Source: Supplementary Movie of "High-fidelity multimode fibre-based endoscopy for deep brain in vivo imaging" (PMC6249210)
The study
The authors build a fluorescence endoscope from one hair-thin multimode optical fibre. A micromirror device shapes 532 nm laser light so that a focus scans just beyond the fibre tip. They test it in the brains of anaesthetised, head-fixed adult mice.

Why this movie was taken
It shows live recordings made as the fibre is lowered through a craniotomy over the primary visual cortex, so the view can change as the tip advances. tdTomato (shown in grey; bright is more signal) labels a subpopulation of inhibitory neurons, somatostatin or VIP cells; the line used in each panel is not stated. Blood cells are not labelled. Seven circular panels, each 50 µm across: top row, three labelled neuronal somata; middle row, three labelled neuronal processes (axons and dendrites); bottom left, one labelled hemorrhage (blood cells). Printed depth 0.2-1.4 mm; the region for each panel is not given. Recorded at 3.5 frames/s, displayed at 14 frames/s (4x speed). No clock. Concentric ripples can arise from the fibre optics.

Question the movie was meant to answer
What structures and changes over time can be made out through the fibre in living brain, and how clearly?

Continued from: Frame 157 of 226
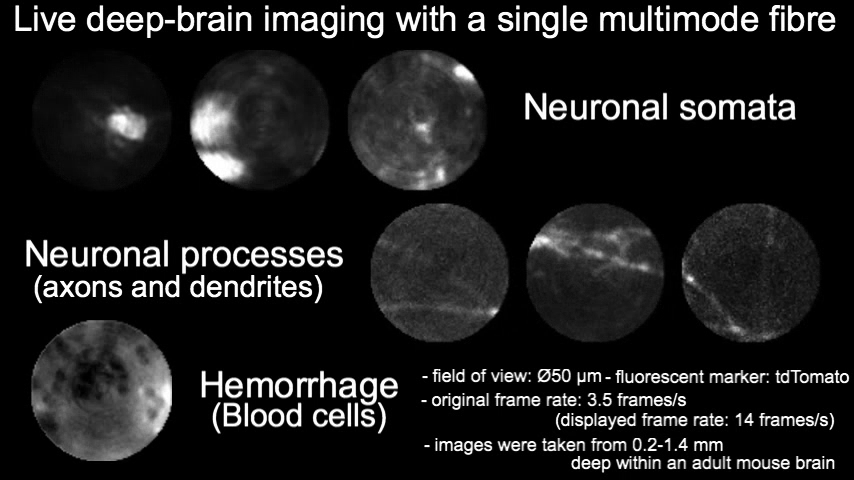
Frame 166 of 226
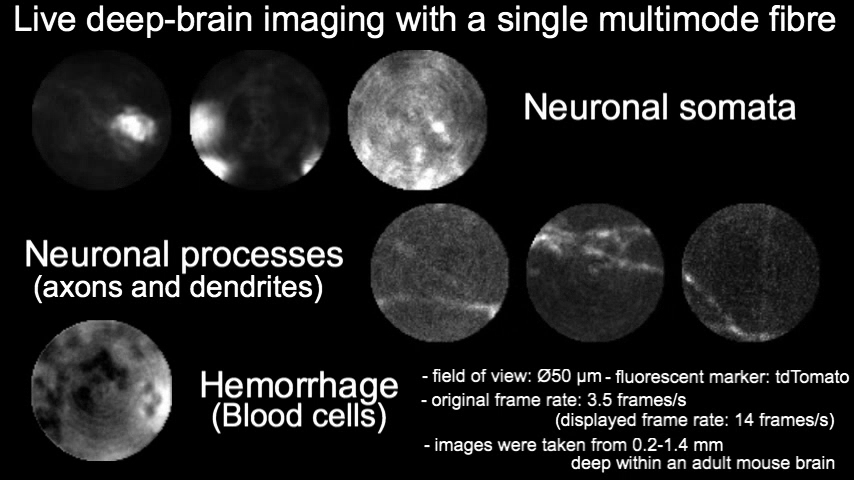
The labelled neurite in the third soma field continues past the tip. Its compact swelling leaves at the margin within about 0.6 s, and a central spot splits into two, drifting about 6 µm before one dominates. These are probably swellings or cut segments of a neurite. The surrounding haze rises as the brightest object exits, so display scaling may contribute. The first soma shifts only about 2-3 µm.

In the first process field, the lower smooth neurite persists while the upper one stays faint. The paired bodies and the middle and third process fields are still repeating their earlier recordings, so the pair's retreat and the overlapping strands are not a second observation of sway or branching.

Red cells reshape gradually. Over about 2.6 s the central cluster darkens and opens angular gaps with no single abrupt step, while cells near the margin roughly keep their places. Slow local rearrangement or a creeping change of focus fits this better than steady flow, which would carry all the cells along.

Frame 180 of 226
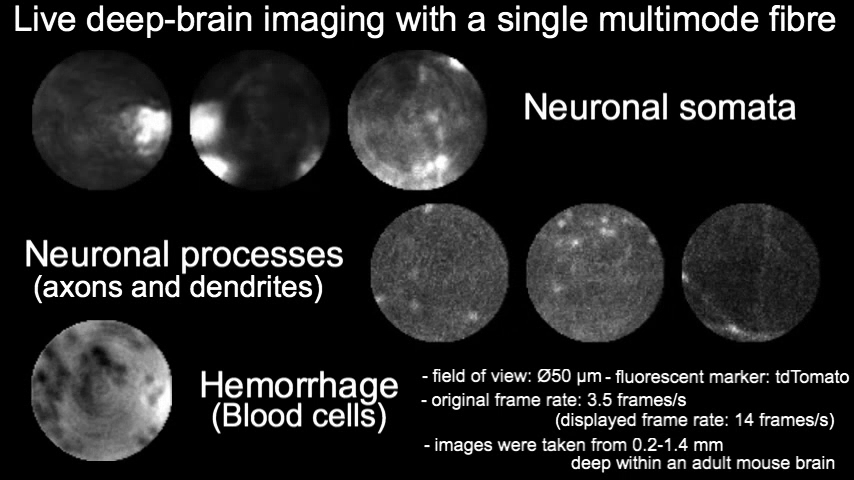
The labelled neurite in the first process field leaves focus over about 4 s, breaking into spots rather than fading evenly. It loses its near stretch, then its far end, and within the last 1.4 s only isolated spots remain, several near its former path. These may be boutons or neurites cut across, so my dendrite reading is less secure. Changing depth explains this better than fragmentation, which would not be expected this fast.

The first soma slides roughly 5-6 µm to the margin, about half of it in the last second or so, turning mottled as before. In the third field, spots line up into a faint strand ending in paired swellings, and another bright structure enters at the opposite margin. Both suggest that a new part of the neuropil is passing the tip.

The central red cell cluster thins gradually over about 2 s, leaving a few dark cells, while separate cells near the margins remain; dispersal or defocus could explain it.

The paired bodies and the middle and third process fields only repeat their first recordings here.

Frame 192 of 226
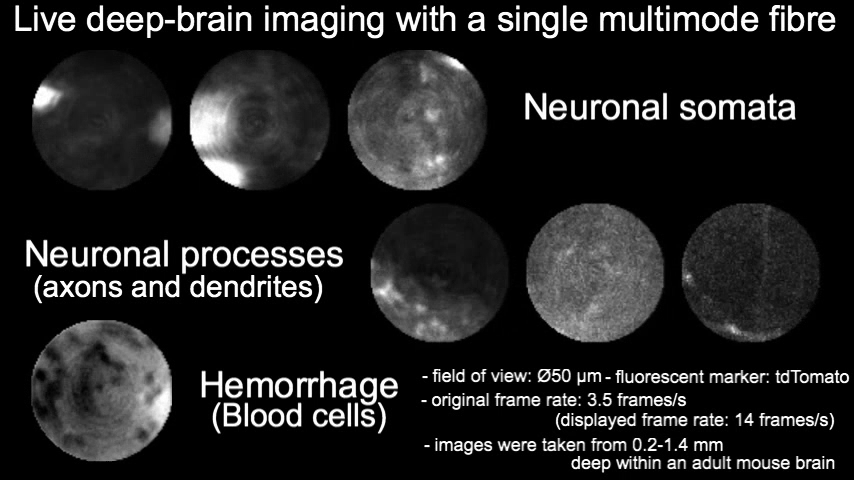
In the first soma field, one labelled interneuron is swapped for another by sideways motion of tissue past the tip. The mottled soma slides about 6 µm and out over about 3 s, while patchy label at the opposite edge condenses within about 0.6 s into a compact structure 8-10 µm wide, probably a soma or thick dendrite, and moves in the same direction.

In the first process field, the last spots fade almost to nothing, which completes the neurite's passage out of focus. That recording then starts again from its opening, so the band of bright swellings now along the margin is the one seen at the beginning and not a new structure or a jump of the tip.

The third soma field blurs and recovers in place, as a brief loss of focus would do. The red cells barely move, giving no further support to dispersal.

The paired bodies and the other two process fields are replays too.

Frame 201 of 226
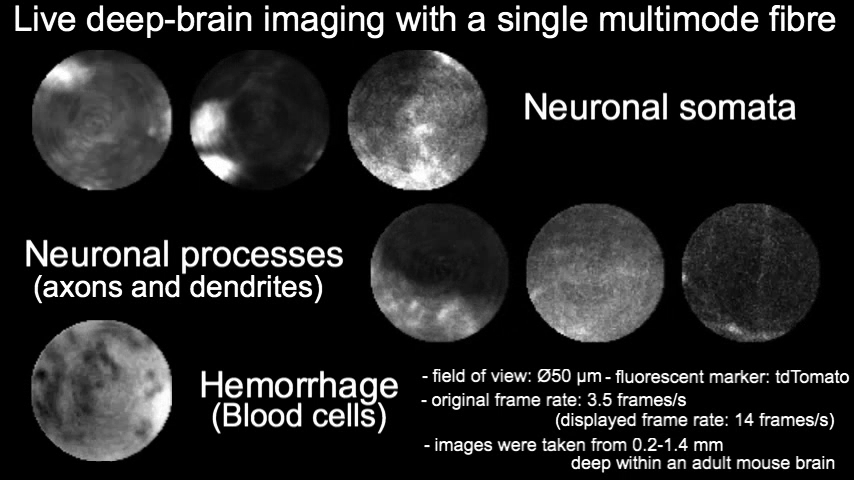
In the first soma field, the newly arrived label keeps moving with the tissue: it condenses further and slides about 10 µm along the margin over roughly 2.6 s, broadening to about 9 by 16 µm before it softens as haze rises. That size would suit an interneuron soma seen partly outside the view. The opposite margin regains some label as the haze builds, so either a second structure or defocused light is entering there.

The third soma field's spots dissolve into spreading glow over the last few frames, while its marginal structure persists. The neurite segments there are probably leaving focus, since nothing in the view breaks up or moves away.

Red cells hold their places until the last frames, when their outlines soften, which suggests defocus rather than flow.

The paired bodies and all three process fields are repeating earlier recordings. The mottled glow against a dark area in the first process field is therefore the opening view again, and the pair's sway is not a further turn.

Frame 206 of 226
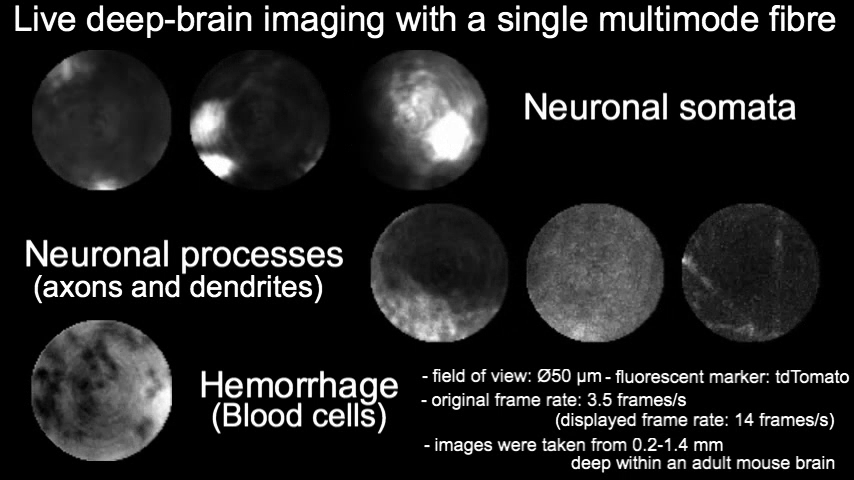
In the first soma field, the marginal interneuron label breaks into dim, mottled patches within about 1 s, much as the earlier soma did when it left focus, and a small labelled structure enters at another margin. One part of the tissue is probably leaving the focal plane as a neighbouring part comes into view.

Red cells soften, then regain contrast in nearly the same places, supporting defocus over flow.

The third soma field's recording ends, with its spots lost in glow, and begins again. The intense soma that appears within one frame is the first cell of the movie and its shift toward the margin is the same shift, so no new interneuron has arrived.

The other soma field and the three process fields remain replays. The oblique neurite that steps into view in the third process field is the earlier sideways jump repeated, so it adds no new case of movement.

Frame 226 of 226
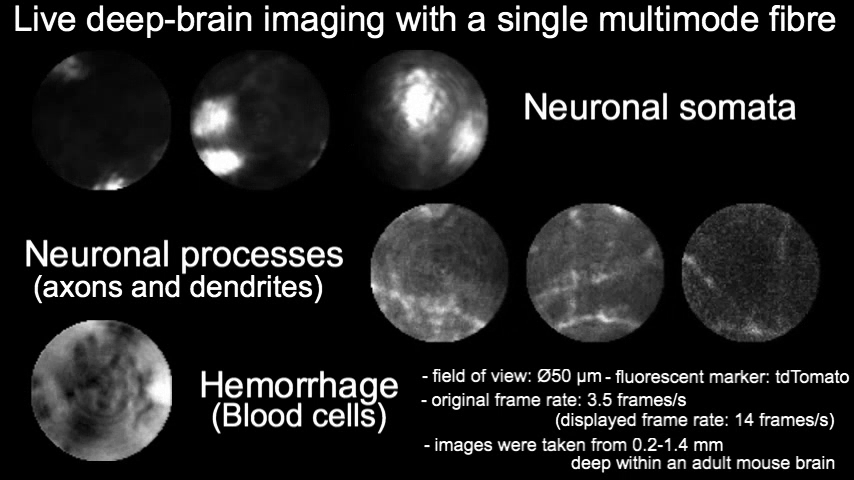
Red cells shift again in abrupt steps after holding for about 2.6 s. Within about 0.6 s most of the separate cells give way to a hazier view with a few dark spots, which lasts little more than a second. One frame then streaks, as if tissue or tip moved during the scan, and a central crowd of rounded dark spots about 3-5 µm across appears, with curved dark outlines on one side, before it partly blurs. The outlines could be cells edge-on, stacked or out of focus. The streak points to movement, so my defocus-only reading no longer suffices.

In the first soma field, label flares at a side margin for less than 1 s. The structure that had faded then brightens again near its old place at the margin, turns mottled and dims, while the small structure at the other margin persists. This fits the same cells moving in and out of focus at the edge of the view.

The other five fields repeat footage already seen, including the paired bodies, the two somata at different depths and the beaded neurites.

Overall, the fibre resolves somata, neurites and red cells intermittently. Motion and focus explain most changes; remodelling and sustained bleeding are not shown.

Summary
SST or VIP interneurons, which inhibit their neighbours, carry tdTomato in somata and neurites; red cells absorb excitation and appear as shadows. Times are tissue time at 3.5 frames/s, assuming every recorded frame is shown. Five panels are shorter recordings that start over: the paired somata after 34 s, the middle, third and first process fields after about 36, 39 and 54 s, and the third soma field after 57 s. Only the first soma and hemorrhage fields run the full 64 s.

Interneuron bodies came and went mostly by relative movement. Paired bodies appeared within 1.4 s, retreated to the margin around 15 s, came back by 19 s and swayed until their recording ended. A first-field soma sharpened at about 21 s and left around 52-55 s as another labelled structure entered opposite. A third-field glow spread at about 22 and 27 s, later withdrew and recurred, favouring a defocused cell over leakage.

Neurites appeared within frames to seconds: a branched strand near 5 s, a smooth one at 25 s and crossing strands near 26-30 s. Such speeds indicate focus and position changes, not growth.

Red cells entered as a clump by 1.4 s, formed a crowd around 36 s, changed abruptly near 43 s and again at 62-63 s. They behaved as loose cells without sustained flow.

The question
The movie answers partly. Somata are often clear, with tapering processes sometimes visible (frames 30, 80 and 137). Frame 1, by contrast, is largely haze in two soma fields. Individual neurites resolve in frames 20, 93, 96 and 105, including swellings a few micrometres wide, but axons and dendrites cannot be separated securely. Unlabelled red cells are resolved by absorption near frames 126-149, less reliably elsewhere.

Changes over time are obvious, but tissue sway, sudden sideways steps and focus shifts explain most of them, and cuts within a recording cannot be excluded. Returns of a view after a restart are replays and say nothing about stability. Without a depth for each panel, clarity cannot be related to depth or region. Activity, remodelling and active bleeding are not shown.

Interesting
1. Paired somata keep an unlabelled gap through one retreat and return (frames 6-119). They may be neighbouring interneurons, perhaps with a thin glial sheet or capillary between them. Two bodies are likely; the gap's content is unknown. Optical sections with astrocyte and vessel labels, or electron microscopy, would test this.

2. Two neurites in the third process field jump together by about 7-8, 5-6 and 6 µm, each time in the same direction and within a frame or two (frames 13, 68-69 and 92). Tissue may stick to the fibre and slip in steps as the tip advances. Confidence is moderate that these are sideways displacements and low on the cause, since edited footage is possible. Raw recordings with logged tip position would test it.

3. Red cells regroup in steps while patterns persist between them (frames 82, 110, 143, 150 and 217). Leaked blood may remain unclotted and be displaced by tissue movement. Compressed vessels are another option: with a later fibre endoscope, blood velocity in a vessel ahead of the tip changed with probe movement (PMC10076269). Confidence is low, because defocus contributes. Labelled red cells, a plasma dye and a fibrin probe, with tip position and heartbeat recorded, would separate leakage, stasis, clotting and motion.

